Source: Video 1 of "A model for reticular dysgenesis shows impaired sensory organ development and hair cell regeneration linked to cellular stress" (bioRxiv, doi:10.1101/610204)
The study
The authors use zebrafish carrying mutations in ak2 (adenylate kinase 2, a mitochondrial enzyme), a model of the human disease reticular dysgenesis, to ask whether the gene matters for sensory organs: the inner ear and the posterior lateral line, whose small organs (neuromasts) sit along the trunk.

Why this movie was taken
A second migrating cell group (primII) starts near the ear at about 2 days post fertilization (dpf), travels along the trunk and deposits secondary neuromasts. The movie follows the trunk of one living, anaesthetised ak2 hg15 mutant (exon 1 frameshift) embedded in agarose; a control embryo is in a separate movie. Green is membrane-targeted EGFP from Tg(-8.0cldnb:LY-EGFP), which labels the migrating primordium, deposited neuromasts, connecting interneuromast cells and skin epithelial cells; from about 4 dpf its lateral-line signal also includes the afferent nerve. Single confocal view, one frame about every 10 min, from about 3.5 to about 4 dpf. Scale bar 50 µm. No clock or structure labels are printed.

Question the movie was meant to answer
How does primII behave along the trunk of an ak2 mutant during this period?

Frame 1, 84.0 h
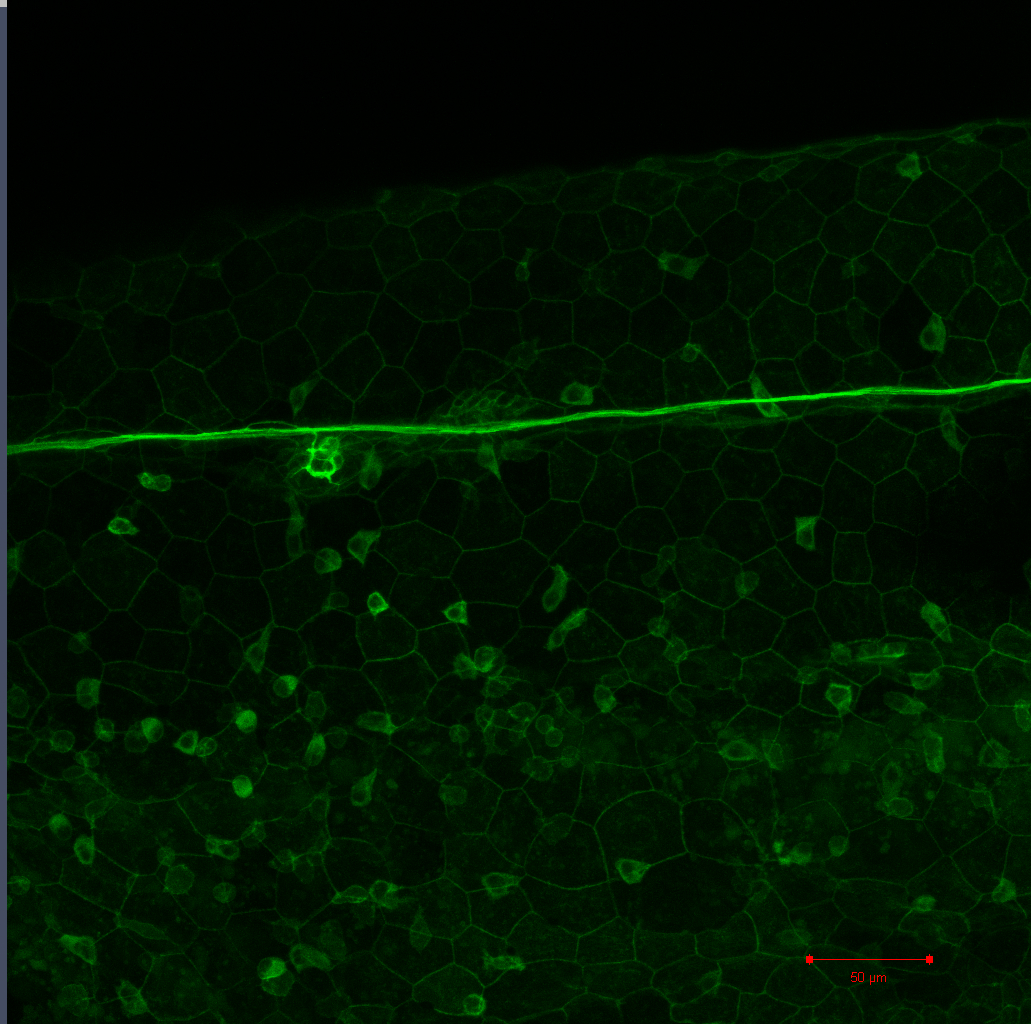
The posterior lateral line senses water movement through neuromasts, small rosettes in which support cells surround mechanosensory hair cells, strung along the trunk and wired to the brain by an afferent nerve. Migrating primordia build it: in normal embryos the first follows a Cxcl12 chemokine stripe to the tail, shedding neuromasts and a thread of interneuromast cells, and the slower primII later adds secondary organs. Collective crawling and rosette assembly both demand energy. Ak2 balances adenine nucleotides in the mitochondrial intermembrane space, so the movie asks whether primII can still travel and deposit cells without normal Ak2.

At the start, this mutant already has a laid-out line. A strongly labelled cable runs along the flank, too fibrous and continuous to be interneuromast cells alone, so it probably includes the afferent nerve. It sends a short branch into a neuromast just ventral to it, ending in a basket that probably wraps the hair-cell bases. Further along, a patch of small, tightly packed cells abuts the cable; it could be part of primII, but one frame cannot show migration. Large polygonal skin cells tile the flank. The scattered small, rounded or flask-shaped cells, densest ventrally, are probably ionocytes, which also express claudin b.

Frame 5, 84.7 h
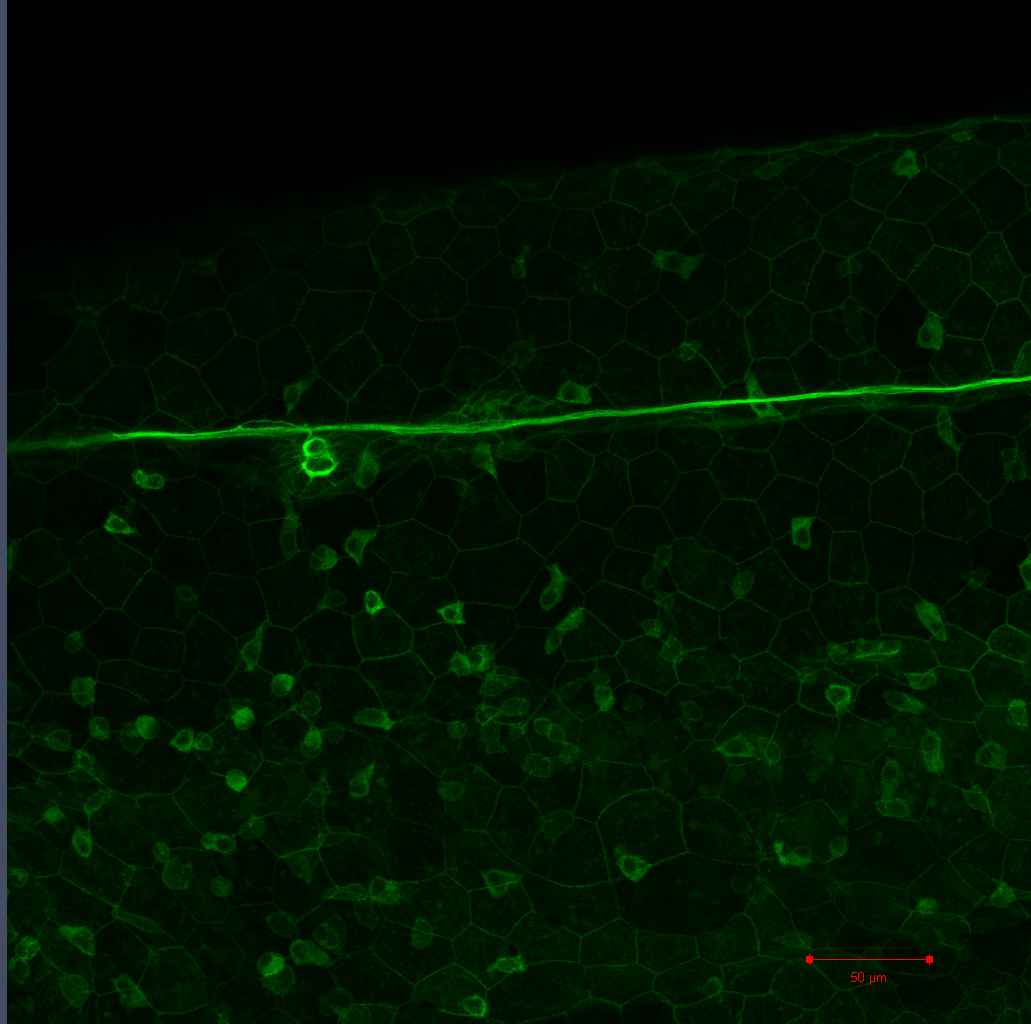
The packed cell group beside the cable starts to move, while the afferent terminal remodels around its targets in the neuromast. Over 40 minutes, small cells fill the gap ahead of the group's front, bringing it about 8 µm closer to a presumed ionocyte that sits just dorsal to the cable. The skin borders around them stay put. Short and slight as this is, it fits primII crawling away from the neuromast, although cells spreading within a fixed patch could look the same so far.

In the neuromast, the irregular basket with spiky side processes resolves into two closed, adjoining loops, still joined to the cable by the same short stalk. In other lateral-line work, filopodia from afferent terminals grow along short-lived hair-cell projections to reach synaptic sites (PMC4441055). Here the neurites have probably pulled in exploratory twigs and thickened those encircling hair-cell bases, each loop perhaps holding one or a few cells. A small change in focal depth could contribute, since one end of the cable also dims and blurs. If this is real remodelling, the mutant's nerve endings remain motile despite the Ak2 defect. The nearby skin mosaic and presumed ionocytes largely keep their arrangement.

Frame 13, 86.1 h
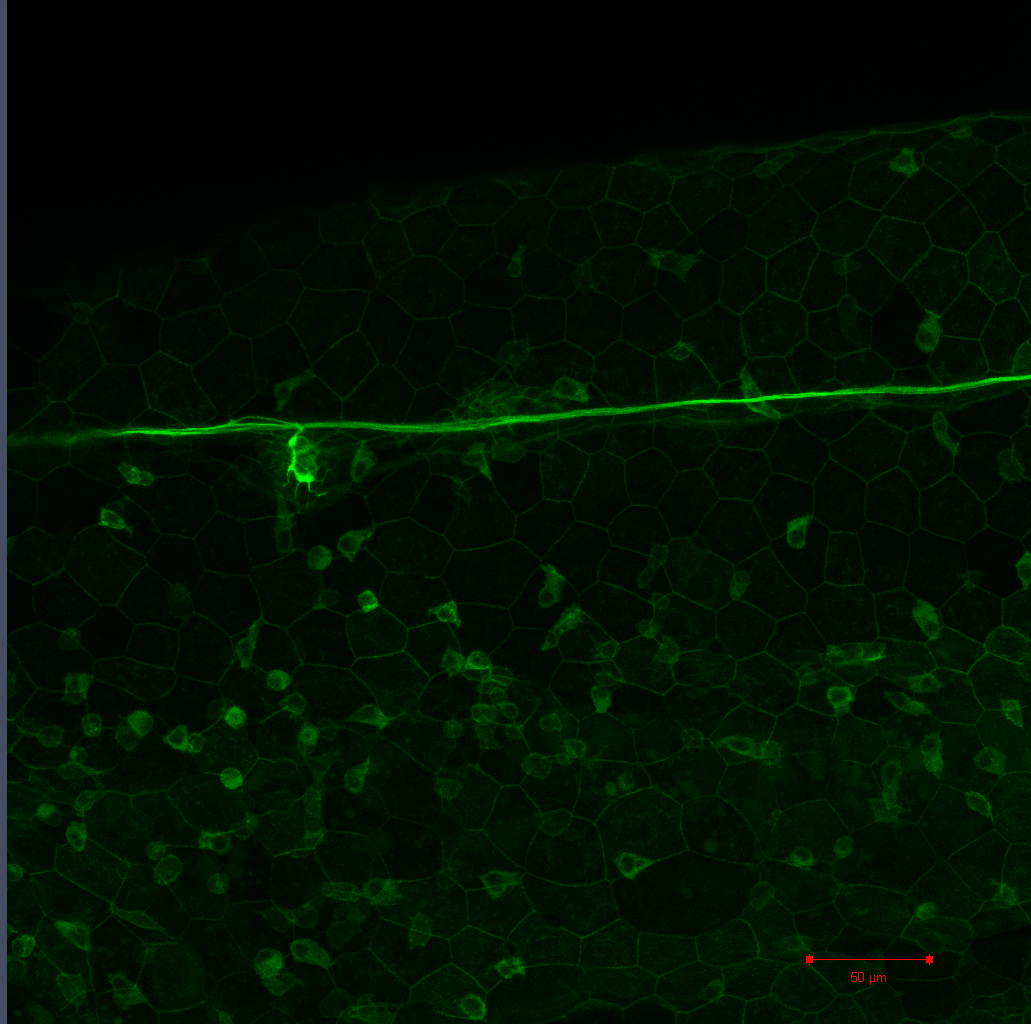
The migrating group presses up against its first obstacle while the afferent terminal opens its loops and sends out new twigs. Over 80 minutes the group's rear edge creeps forward about 3 µm, leading cells crowd against the presumed ionocyte dorsal to the cable, and cell outlines also emerge on the ventral side of the cable, so the group probably straddles it. The front itself gains only a few micrometres. This slow start could reflect cells rearranging before they pass the ionocyte, or ordinary unevenness in collective crawling; nothing here ties it to Ak2.

In the neuromast, the two closed loops last until about 85.4 h and then give way. Spikes appear along one flank of the terminal, the opposite sides of both loops fade, and by 86.1 h a thick, knobbly process runs down one side, with branched twigs about 10 µm long spreading ventrally. Rounded cell outlines remain where the loops were, so the neurite probably let go of cells still in place, perhaps hair cells. Actin-driven sprouting and retraction could do this. A focal shift may add to it, but the stepwise change and the still-sharp cable favour real motility.

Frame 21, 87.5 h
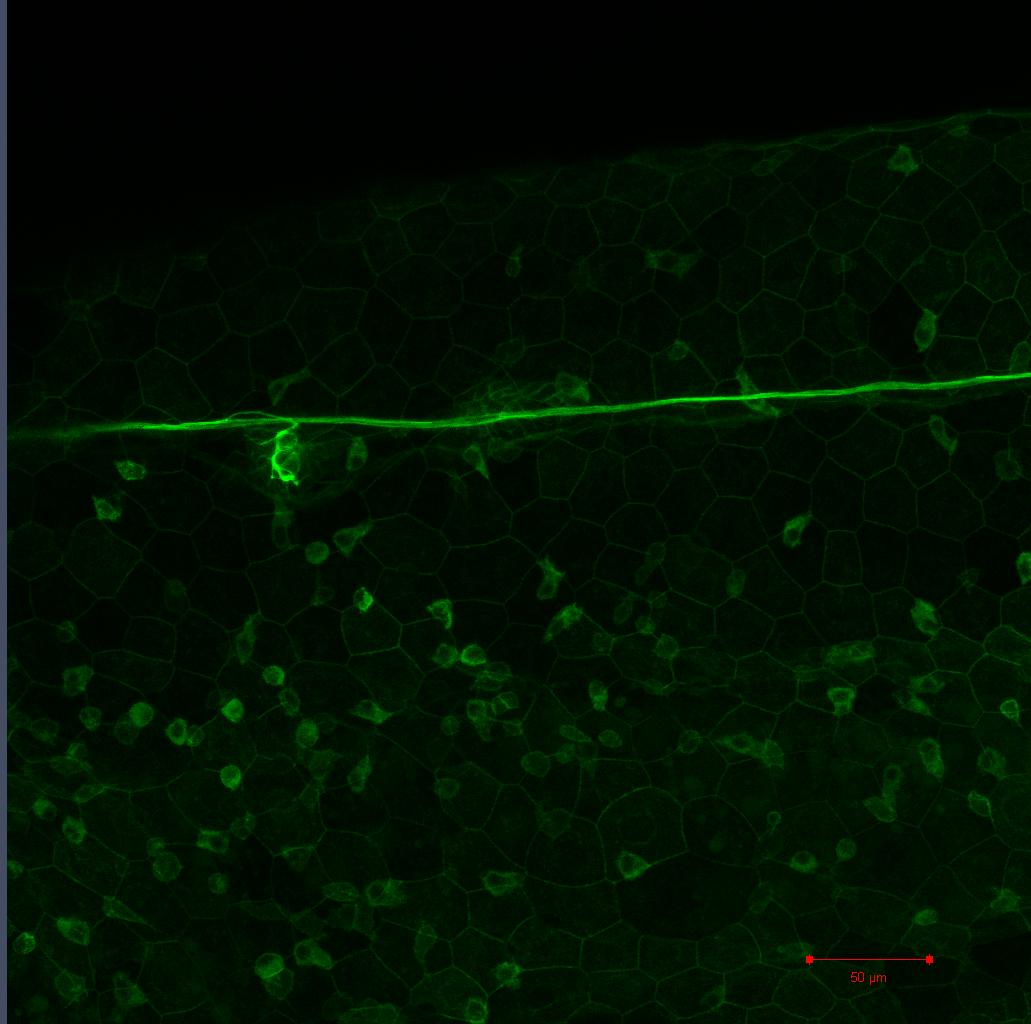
PrimII, as the packed group increasingly appears to be, slides over its landmark: its leading cells reach and overlap the presumed ionocyte dorsal to the cable, about 10 µm further on in 80 minutes, while its rear edge gains only about 2 µm. The group therefore lengthens along the cable, as if the leading cells move first and the rest follow. One leading cell is briefly round beside the ionocyte at about 86.8 h.

The afferent terminal swings back toward enclosing its target cells, so the letting-go at 86.1 h looks like one phase of an ongoing probing cycle. The long ventral twigs persist for about half an hour, then shorten to small knobs by 87.5 h. Meanwhile the thick side process bends into a C around the rounded outlines, short spikes emerge on its outer face, and thin strands partly bridge the open side. Because the rounded cells and the stalk's attachment persist, the neurite is probably reshaping locally, though focus may alter how complete the ring looks.

A faint strand bowing ventrally past the neuromast is clearer now. It may be interneuromast cells, which in other larvae are displaced ventrally as secondary neuromasts are laid down (PMC4823859).

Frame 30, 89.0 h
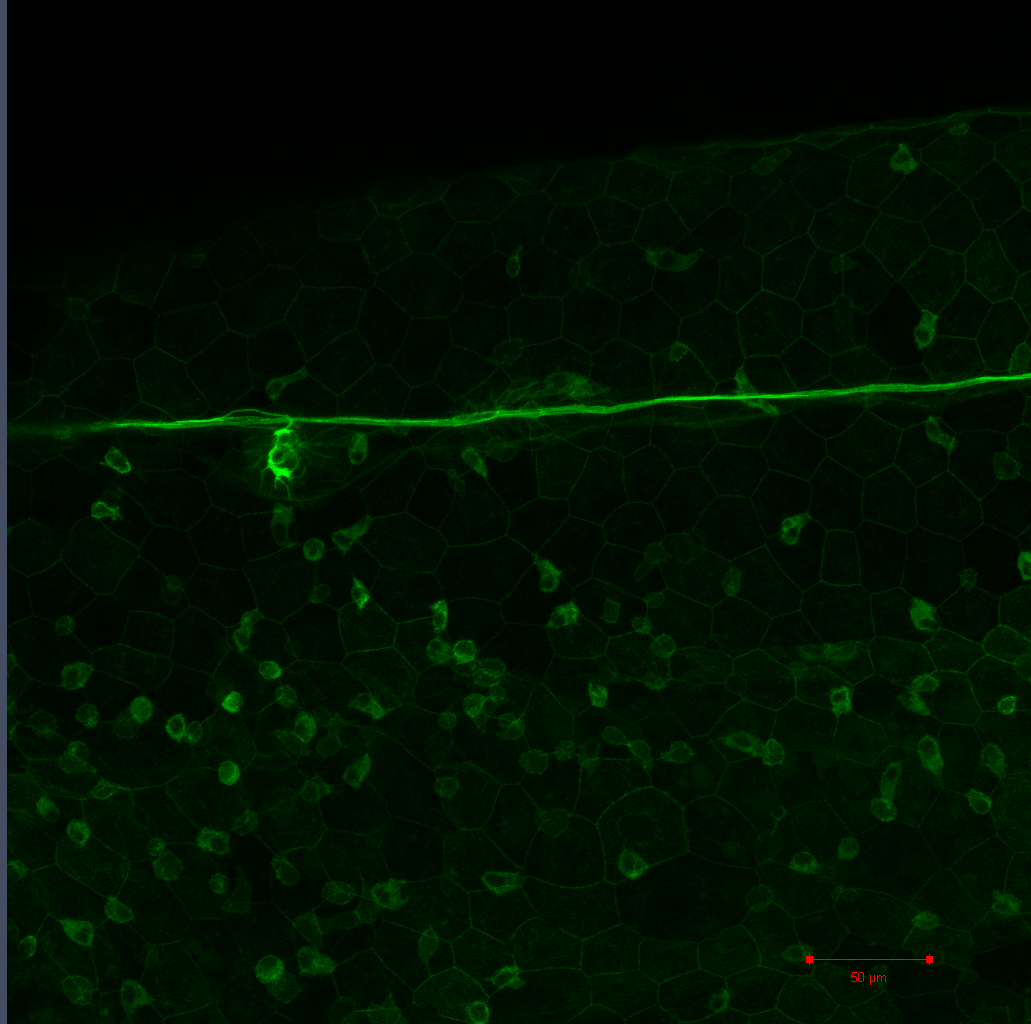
PrimII moves past its first landmark. Leading cells now lie beyond the presumed ionocyte dorsal to the cable, about 10 µm further than at 87.5 h, and the rear edge has followed by about 7 µm. The ionocyte is embedded among migrating cells, and cells on the ventral side of the cable are clearer too. Moving front and rear together is what a cohesive primordium does, and it argues against a deposited or stalled cluster. Only the control can show whether the pace is normal.

The afferent terminal completes another round of enclosure and is already sprouting again, which supports the probing cycle proposed at 87.5 h. The C-shaped process first thickens at its ventral base. By 89.0 h bright neurite rims two or three adjoining rounded outlines, probably hair-cell bases, while forked twigs up to about 10 µm long extend ventrally. Contact and exploration seem to coexist within one arbor, probably through local actin turnover. Fine lines radiating from the terminal also stand out more, perhaps support-cell membranes; a slight focal change could reveal these and help complete the rings.

Several presumed ionocytes change outline, one ventral to the neuromast narrowing into a spindle, but most stay within the same skin mosaic.

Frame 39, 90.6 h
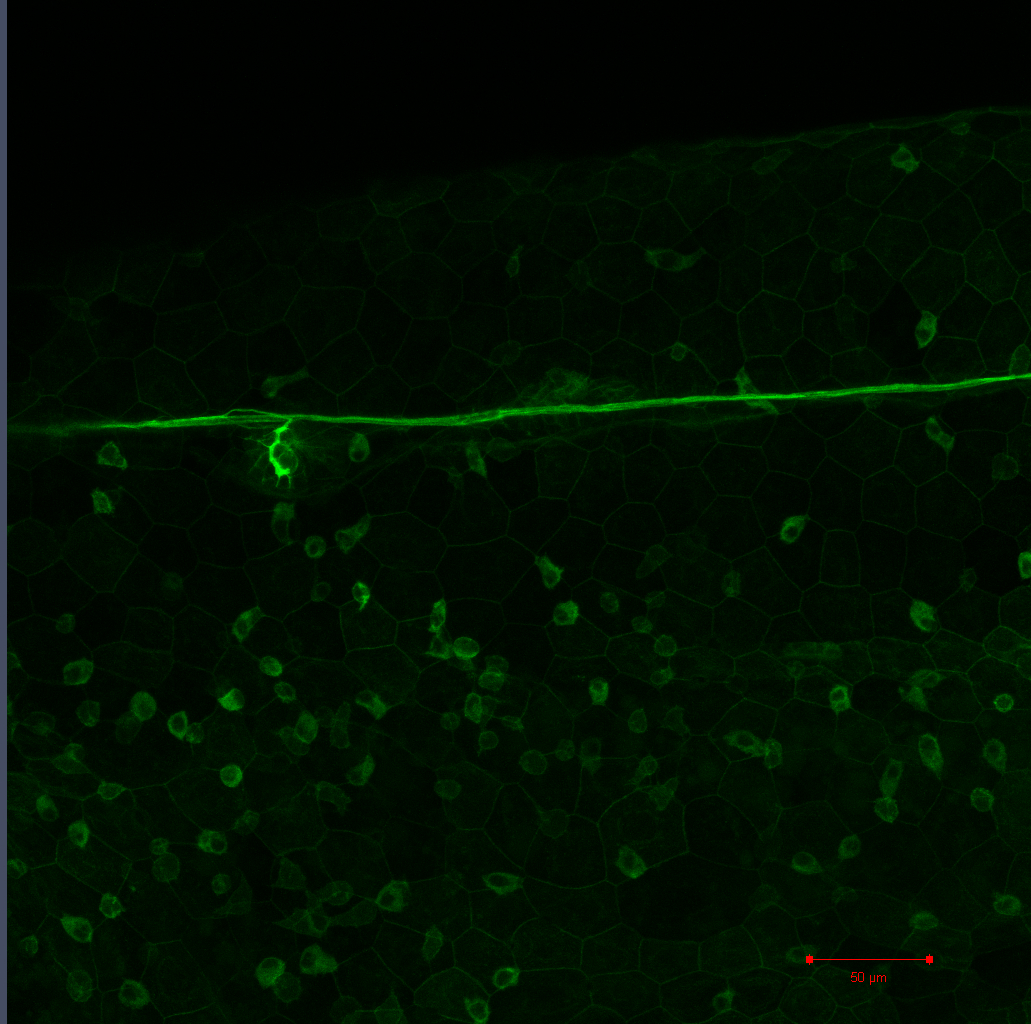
PrimII keeps travelling as a cohesive group. Over 90 minutes its front and rear edges each advance 12 to 14 µm along the cable relative to the skin, about 8 µm per hour, so the group now straddles the presumed ionocyte with roughly equal lengths on either side. The skin it has left looks empty of packed cells, so no cluster has been dropped here. Coordinated movement of both ends suggests that traction and cell-cell adhesion are working in this mutant.

The afferent terminal reopens on one side, a further turn of the probing cycle, but this time it keeps hold of at least one target. The loop nearest the stalk loses its bright rim, leaving a thick C-shaped process that cups a single clear rounded outline, probably a hair-cell base, closed on the far side only by a thin line. New twigs sprout mainly from the outer face of the C, branching toward the cable by 90.6 h, while the forked ventral twigs give way to short prongs. Membrane is probably being redistributed within an arbor whose main trunk persists, although a small focal change could hide part of the second loop.

Near the neuromast one presumed ionocyte becomes triangular and its neighbour draws in its projections.

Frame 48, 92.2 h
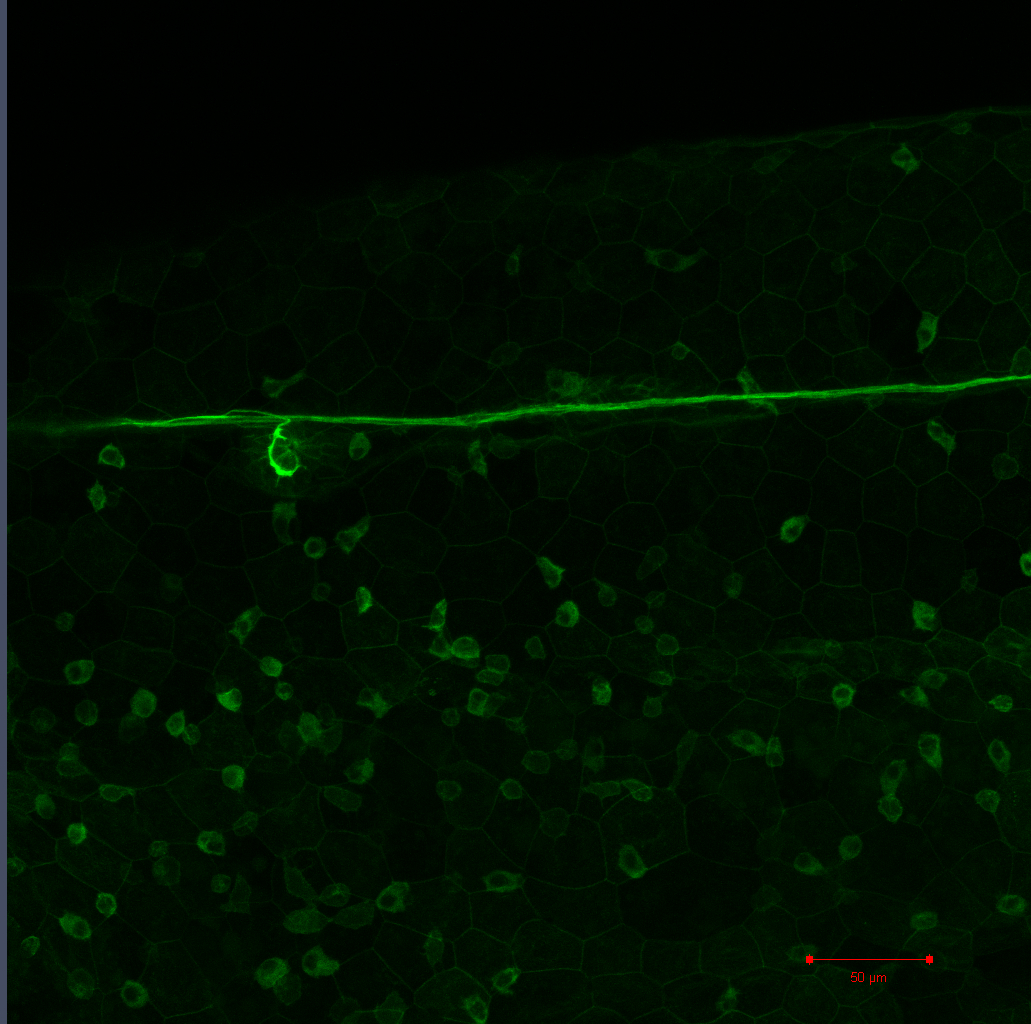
PrimII makes its fastest progress so far. Front and rear both advance about 16 µm in 90 minutes, close to 10 µm per hour, and cells inside it move with the front. Most of the group now lies beyond the presumed ionocyte, which stands out as a rounded cell again as the primordium's tail slips past it. This is active collective migration in an ak2 mutant, leaving no obvious cluster behind.

The afferent terminal meanwhile swings from sprouting back to consolidated contact, retracting most of its twigs while tightening around the target it kept. It is still spiky around 91.3 h, but by 92.2 h the outer face of the C is nearly smooth, the ventral prongs are down to one short stub, and its ventral end curls under the rounded outline, probably a hair-cell base, ending in a small hook on the far side. Membrane and actin from withdrawn twigs may be feeding the main process, though focus could hide fine tips.

Near the cable, a triangular presumed ionocyte rounds up while its neighbour grows short spikes. More ventrally, a loose cluster of fine puncta appears between skin cells from about 91.5 h, perhaps membrane debris or cargo inside an unlabelled cell.

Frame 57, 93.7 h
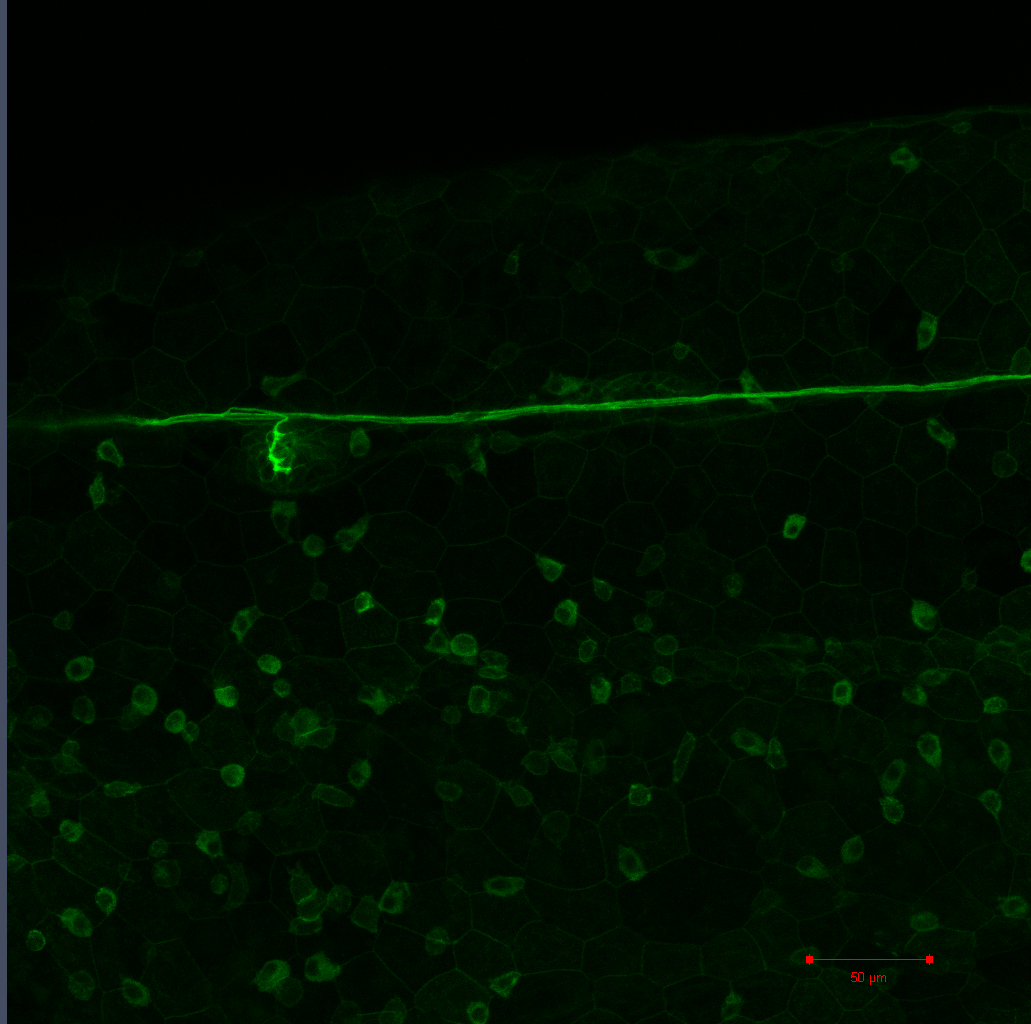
PrimII clears its first landmark: its rear edge slips past the presumed ionocyte dorsal to the cable by 93.7 h, and its front has gone about 9 µm further, toward a second presumed ionocyte that lies across the cable. The front has begun to slow while the rear catches up, so the group is slightly shorter than before, not stretched. It looks fainter, but so does the whole field, as the reporter bleaches. The skin behind it holds no packed cluster.

The afferent terminal re-closes and then loosens again, so the consolidation at 92.2 h was another brief phase. The hook first extends into a nearly complete rim around the retained outline by about 92.7 h, with short ventral spikes returning soon after. The rim stays fairly complete until about 93.4 h, then gives way to a shorter, knobbly process with a blunt ventral end. Thin loops now bulge from its outer face, perhaps fine neurites sampling neighbouring hair cells. Sharper support-cell outlines suggest a slight focal change that could exaggerate the opening.

Ventrally, the loose cluster of puncta drifts about 12 µm along a skin border to a star-shaped cell, keeping together as cargo in one moving cell would.

